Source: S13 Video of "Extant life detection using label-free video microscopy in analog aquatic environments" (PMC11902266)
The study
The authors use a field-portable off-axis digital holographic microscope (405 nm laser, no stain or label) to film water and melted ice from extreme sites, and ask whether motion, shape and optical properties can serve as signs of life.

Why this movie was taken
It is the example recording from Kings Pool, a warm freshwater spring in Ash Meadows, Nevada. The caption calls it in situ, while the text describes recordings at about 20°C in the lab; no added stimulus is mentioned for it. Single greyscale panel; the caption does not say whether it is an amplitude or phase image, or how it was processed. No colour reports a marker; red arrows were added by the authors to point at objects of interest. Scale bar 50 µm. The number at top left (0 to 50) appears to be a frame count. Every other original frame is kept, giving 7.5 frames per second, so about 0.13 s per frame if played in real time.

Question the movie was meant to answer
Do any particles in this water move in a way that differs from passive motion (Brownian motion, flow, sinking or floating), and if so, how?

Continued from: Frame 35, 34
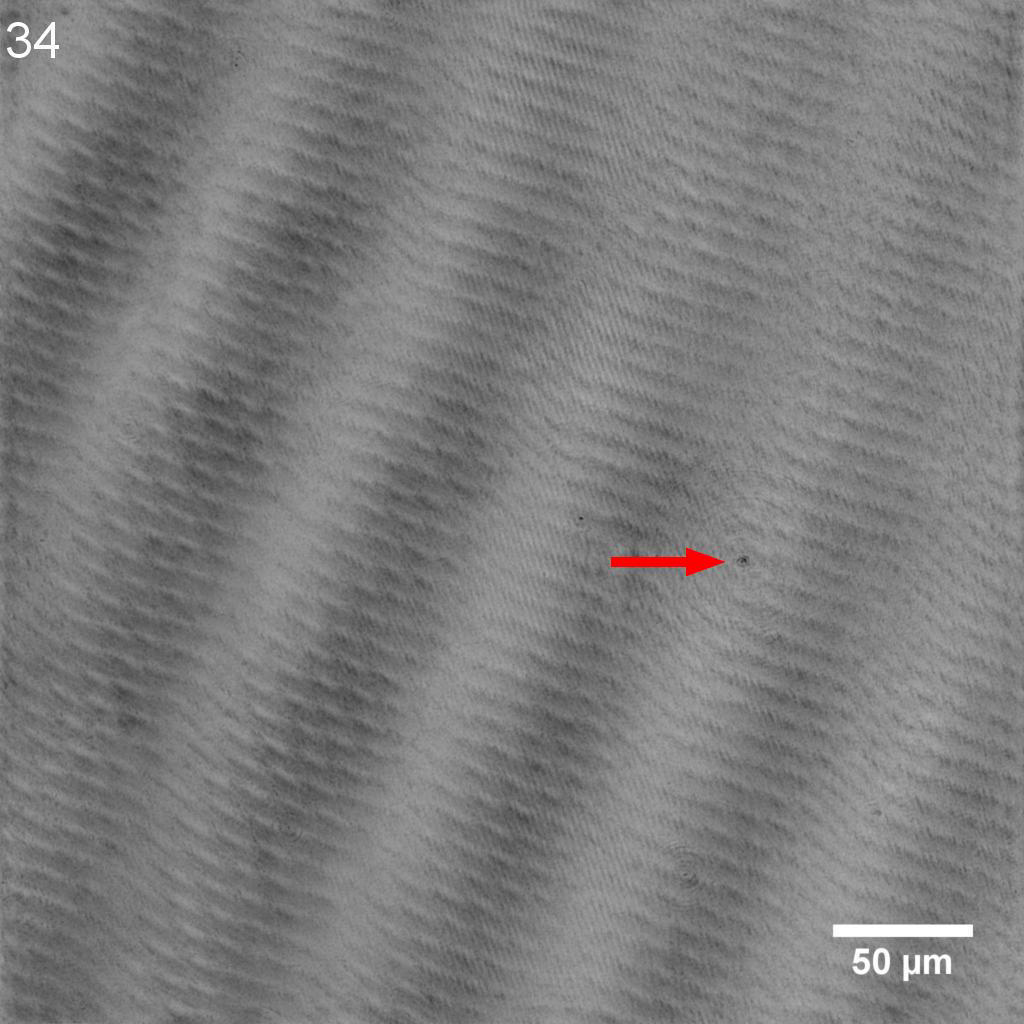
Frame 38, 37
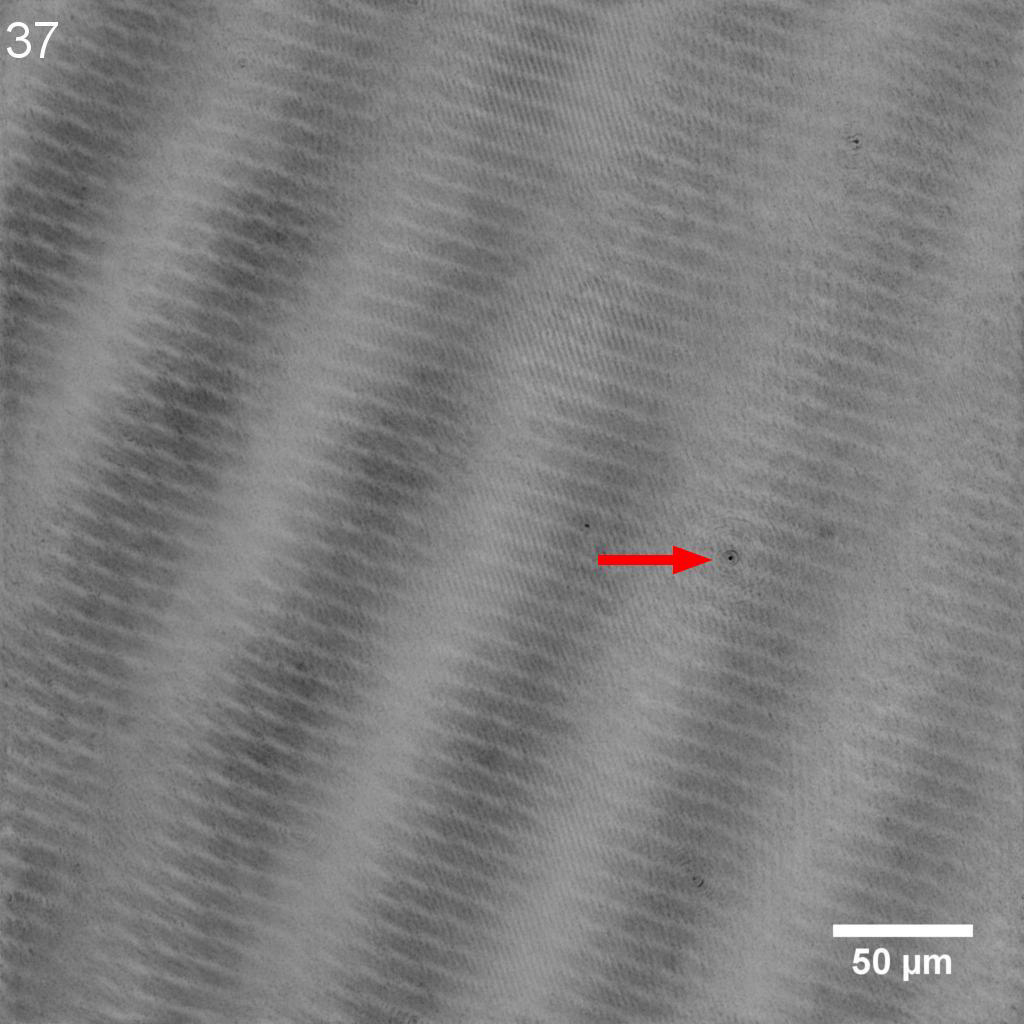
The second swimmer has all but stopped, so the slowdown at clock 34 was the start of a pause. It makes one more step of about 6 to 7 µm toward the central particle (roughly 50 µm/s if played in real time), then shifts only about 1 and 2 to 3 µm. The last shift follows the drift, and the gap to the central particle stays near 52 µm across both steps, so the cell is now being carried like its passive neighbours, which drift about 3 to 6 µm over the interval.

Its flagellar drive has probably dropped or stalled. Swimming straight along the optical axis could hide motion, but at its former speed it would cover over 25 µm in depth, and it remains a dark, ringed point. The pause, about 0.27 s so far, could precede a reorientation, though no new heading is visible.

Another ringed dark particle has come into view, but nothing links it to the lost first cell.

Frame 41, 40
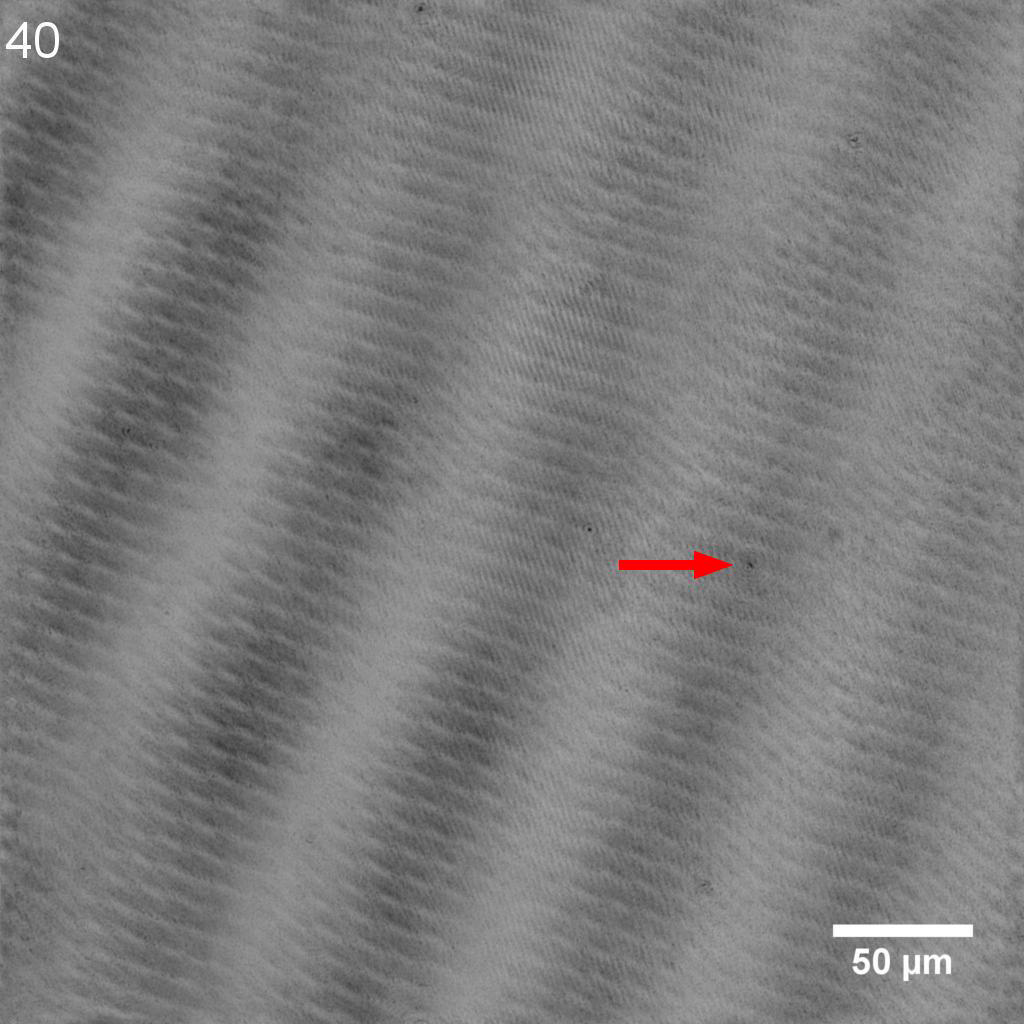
The second swimmer stays nearly stalled at first, then appears to move off again on a nearly reversed heading, so the pause at clock 37 probably ended in a reorientation. It shifts only about 2 then 3 µm, little more than drift, before a step of about 6 to 7 µm (roughly 50 µm/s if played in real time). The cell is barely detectable at clock 39, so that split leans on the arrow. More securely, its gap to the central particle widens from about 52 to 59 µm, whereas it had been closing, and other trackable particles drift only about 1 to 3 µm over the whole interval.

Weak flagellar drive therefore lasted about 0.5 s, longer than a typical flagellar switch in other bacteria. A longer motor pause, a flagellate's altered beat, or swimming through depth could explain it; the cell's fading and loss of rings leaves depth open. One modest step cannot yet establish a new run.

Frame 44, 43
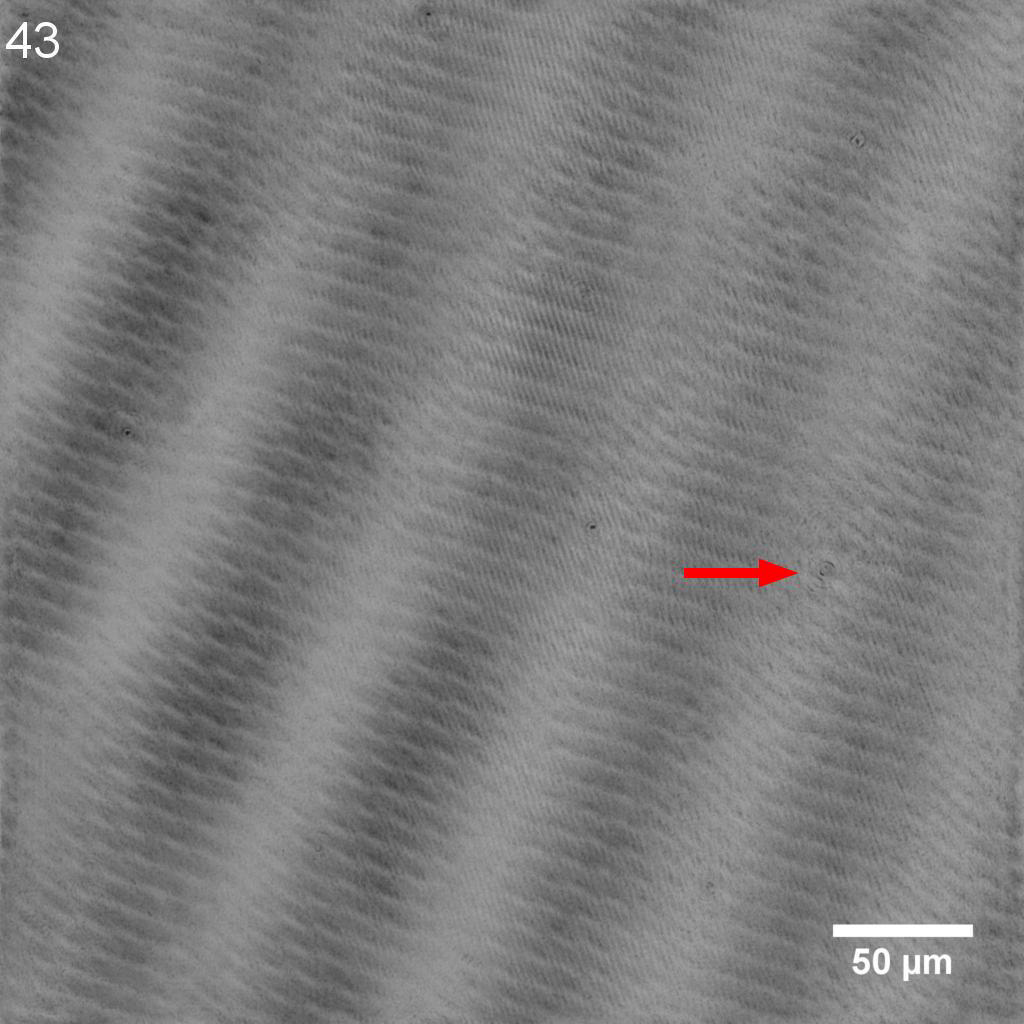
The second swimmer has begun a genuine new run, so the modest step at clock 40 was its start. The cell advances about 8, 8 and then 9 to 12 µm (roughly 60 to 90 µm/s if played in real time), widening its gap to the central particle from about 59 to 85 µm. It now travels roughly with the drift, but its neighbours shift only about 0 to 3 µm, so the cell's own drive must supply most of its motion.

Its recovery after about 0.5 s of weak progress shows that the motor was still energised, and the nearly reversed heading makes a pause followed by reorientation more likely. A motor switch or a changed flagellate beat could both do this. Its path bends in the last step, which needs no second turn. The cell fades, then spreads into broad rings while the central particle stays compact, so it is probably changing depth and its true speed may be higher.

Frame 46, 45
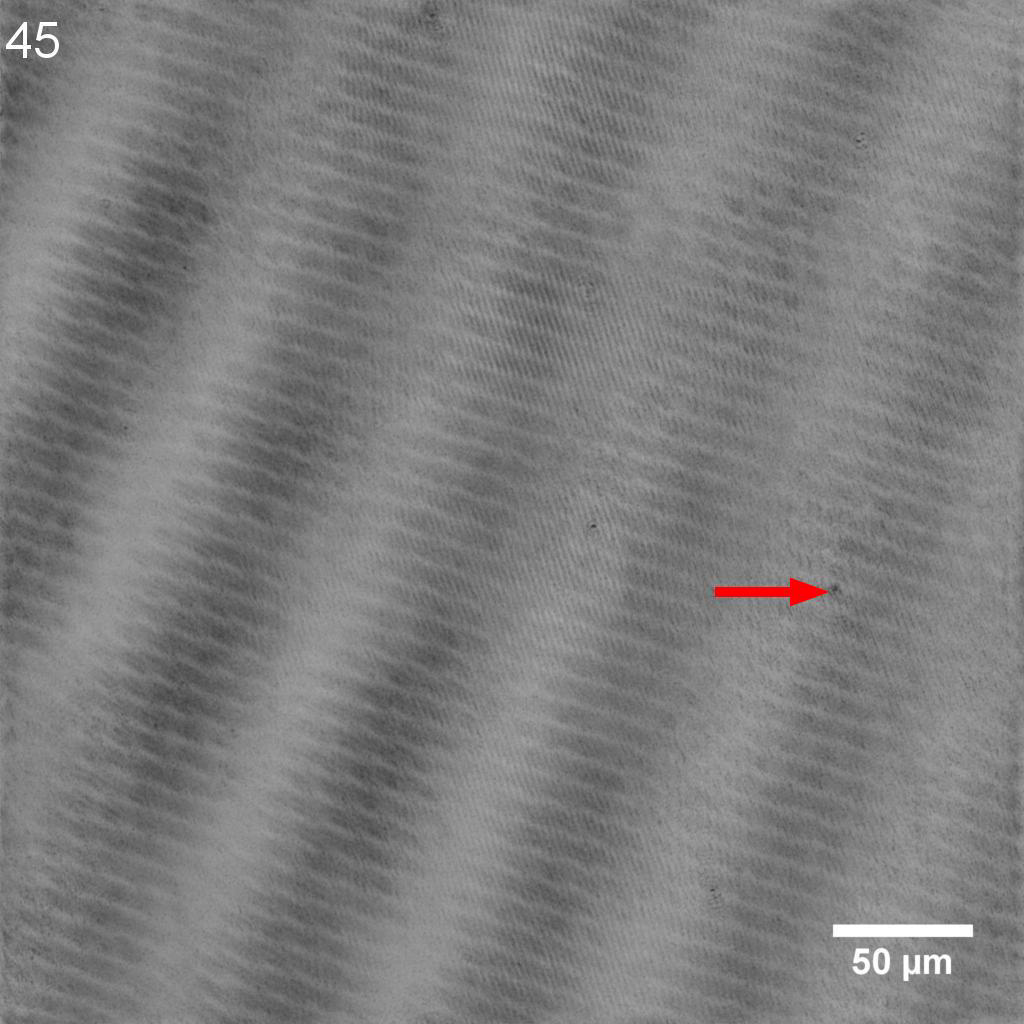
The second swimmer keeps its run going for one more step, then nearly stalls again. It covers about 8 µm (roughly 60 µm/s if played in real time), widening its gap to the central particle from about 85 to 91 µm, then shifts only 1 to 2 µm. The central particle and other trackable neighbours move about 2 µm or less over the whole interval, so the first step was self-propelled but the second cannot be told apart from passive motion.

Because the cell cannot coast, its flagellar thrust must have dropped, turned along the optical axis, or reversed between samples. This may be another pause before a turn, as at clock 37, but one short step shows no new heading.

The cell's rings collapse to a compact point and then blur, but a nearly stationary neighbour also goes from ringed to compact to striped, so the depth change I inferred at clock 43 is less secure.

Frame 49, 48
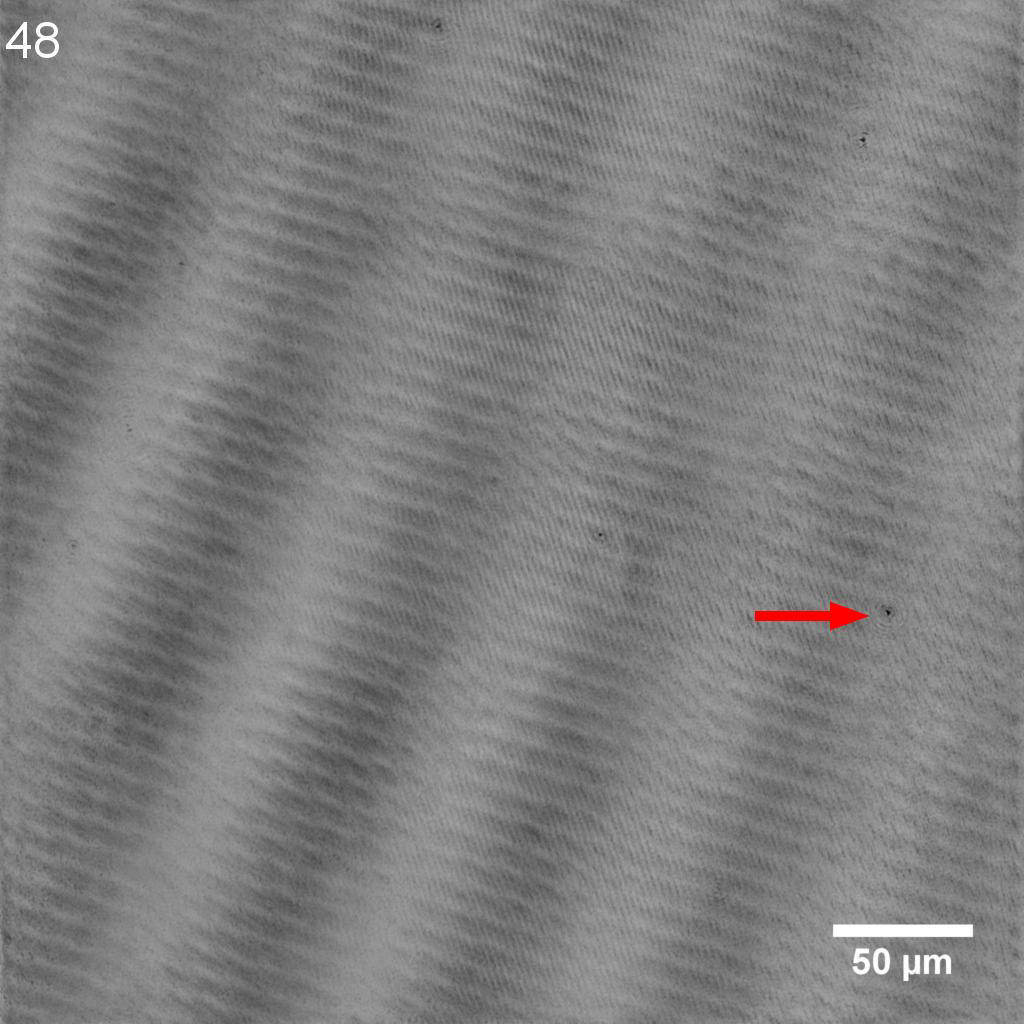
The second swimmer has resumed its run, so the near-stall at clock 45 was brief and led to no reversal. It covers about 7 µm in each of three steps (roughly 50 µm/s if played in real time) on an almost straight course, widening its gap to the central particle from about 90 to 106 µm. That particle drifts about 4 µm in a similar direction and other trackable particles shift about 1 to 4 µm, so passive drift explains only a small part of the movement.

The even steps suggest steady flagellar thrust after a short interruption, as in a motor or beat pause, although a temporary tilt along the optical axis would look the same. The cell now makes less than half the projected speed of its fastest run, through weaker thrust or a tilted path. It goes from faint to dark and ringed without changing pace, so its contrast is not a guide to its thrust. Whether it is a bacterium or flagellate remains unresolved.

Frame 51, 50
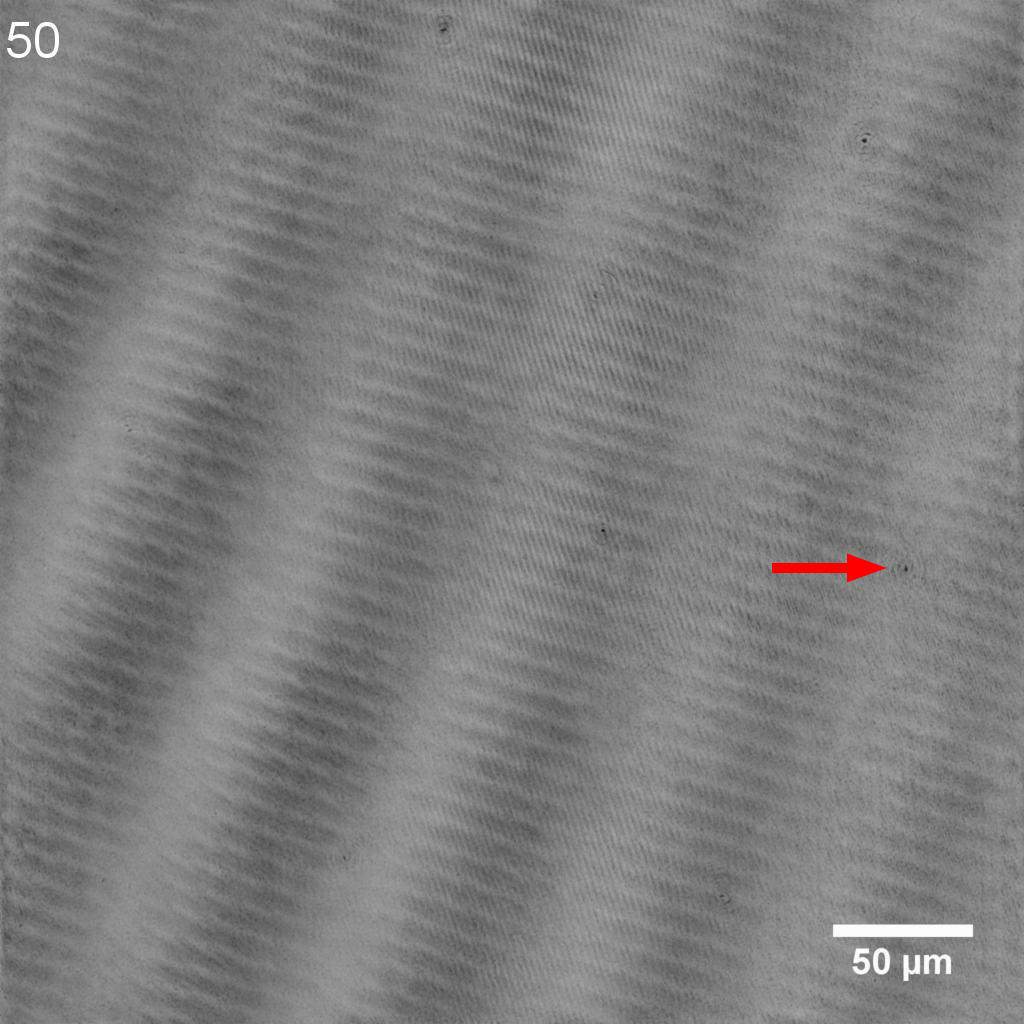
The second swimmer turns again and speeds up, so the even run at clock 48 gives way to a new heading. It moves about 5 to 7 µm, then about 12 to 13 µm (roughly 45 and 95 µm/s if played in real time). Its course swings by about 55° and then by a further 50 to 65°, both in the same sense, so it ends some 120° from its earlier run. The cell is faint midway, so the split is approximate. Its gap to the central particle barely widens, from about 106 to 109 µm, because its last step runs across that line. Other trackable particles drift only about 1 to 2 µm, so the cell is still self-propelled.

The recovered speed makes a failing motor an unlikely reason for the slower run; a path tilted in depth or adjustable flagellar thrust fits better. Across the clip, two probable living cells repeatedly run, slow and turn independently of the drift, with no shared heading to suggest taxis. That supports active motility but does not distinguish bacterium from flagellate.

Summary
Two probable living microbes swim through sparsely populated spring water among passively moving particles. At this scale cells cannot coast, so sustained travel requires a working motor, most likely flagellar. Times assume real-time playback (50 clock counts, about 6.7 s).

The first cell swims fast from clock 0 to 2 (about 160 µm/s), slows, nearly stops and turns at clock 6–8, and turns sharply twice more at clock 12 and 13. It then makes a long run to the field edge, reaching about 150–170 µm/s at clock 22–24. It appears to turn back there by clock 26, is last followed at clock 30, and is lost by 31, probably by leaving.

The second cell, marked from clock 15, first makes short steps at the field edge, with near-reversals at clock 19 and 22–23. It runs inward at clock 23–26, reverses almost exactly at 26, turns again at 27, and runs inward at 100–135 µm/s until 32. It slows, nearly stalls at clock 35–39, then leaves on an almost reversed heading, ending about 60 µm from its clock 37 position, with a brief stall near 45 and a final turn of about 120° at 48–50. Speeds are projected, and faint stretches rely on the authors' arrows.

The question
Yes: two particles move unlike passive matter. They run at roughly 50–170 µm/s, slow, stop and restart, and turn independently of each other and sometimes against the drift. Diffusion of a 1 µm particle gives under 1 µm per frame, while eight trackable neighbours are carried in one shared direction at only about 5–11 µm/s. The strongest evidence is clock 0–3 and 16–19 for the first cell, and 23–27, 30–32 and 37–43 for the second.

The movie answers clearly that motion is active, but only partly how: the pattern resembles run-and-turn with frequent reversals, yet depth travel and 0.13 s sampling blur stops and turns. It identifies neither organism nor motor, and shows no taxis.

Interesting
1. Both cells exceed 100 µm/s, faster than many familiar flagellated bacteria, but not beyond bacteria in general: marine bacteria are reported to average about 100 µm/s (PMC12173485), and *Vibrio cholerae* averages 94 µm/s in buffer (PMC8478464). They could be fast bacteria or small flagellates. I am fairly confident of the speed if playback is real time, but not of identity. High-speed imaging with flagellar staining, plus inhibitors of ion-driven motors or dynein, would test this.

2. The second cell repeatedly turns back by about 150–180°, sometimes at full speed within one frame (clock 19 and 26) and once after about 0.5 s of weak progress (clock 35–39). The first cell also makes turns nearer a right angle. Elsewhere, a polarly flagellated bacterium mixes reversals near 170° with flicks near 90° and frequent slowing (PMC8478464), so run-reverse swimming is an attractive guess; a flagellate with a reversing beat is an alternative. Confidence is moderate for the reversals and low for the mechanism. Three-dimensional tracking of many cells from the holograms would show whether reversals and flicks alternate.

3. The passive particles form two groups. Eight, including the central particle, which travels about 31 µm, share one drift direction, and their different speeds fit a slow flow that varies with depth. Two others stay within about 2–7 µm throughout, so they are probably stuck to or beside the chamber wall, which also argues against stage drift. Depth-resolved tracking with killed cells or beads would test this.

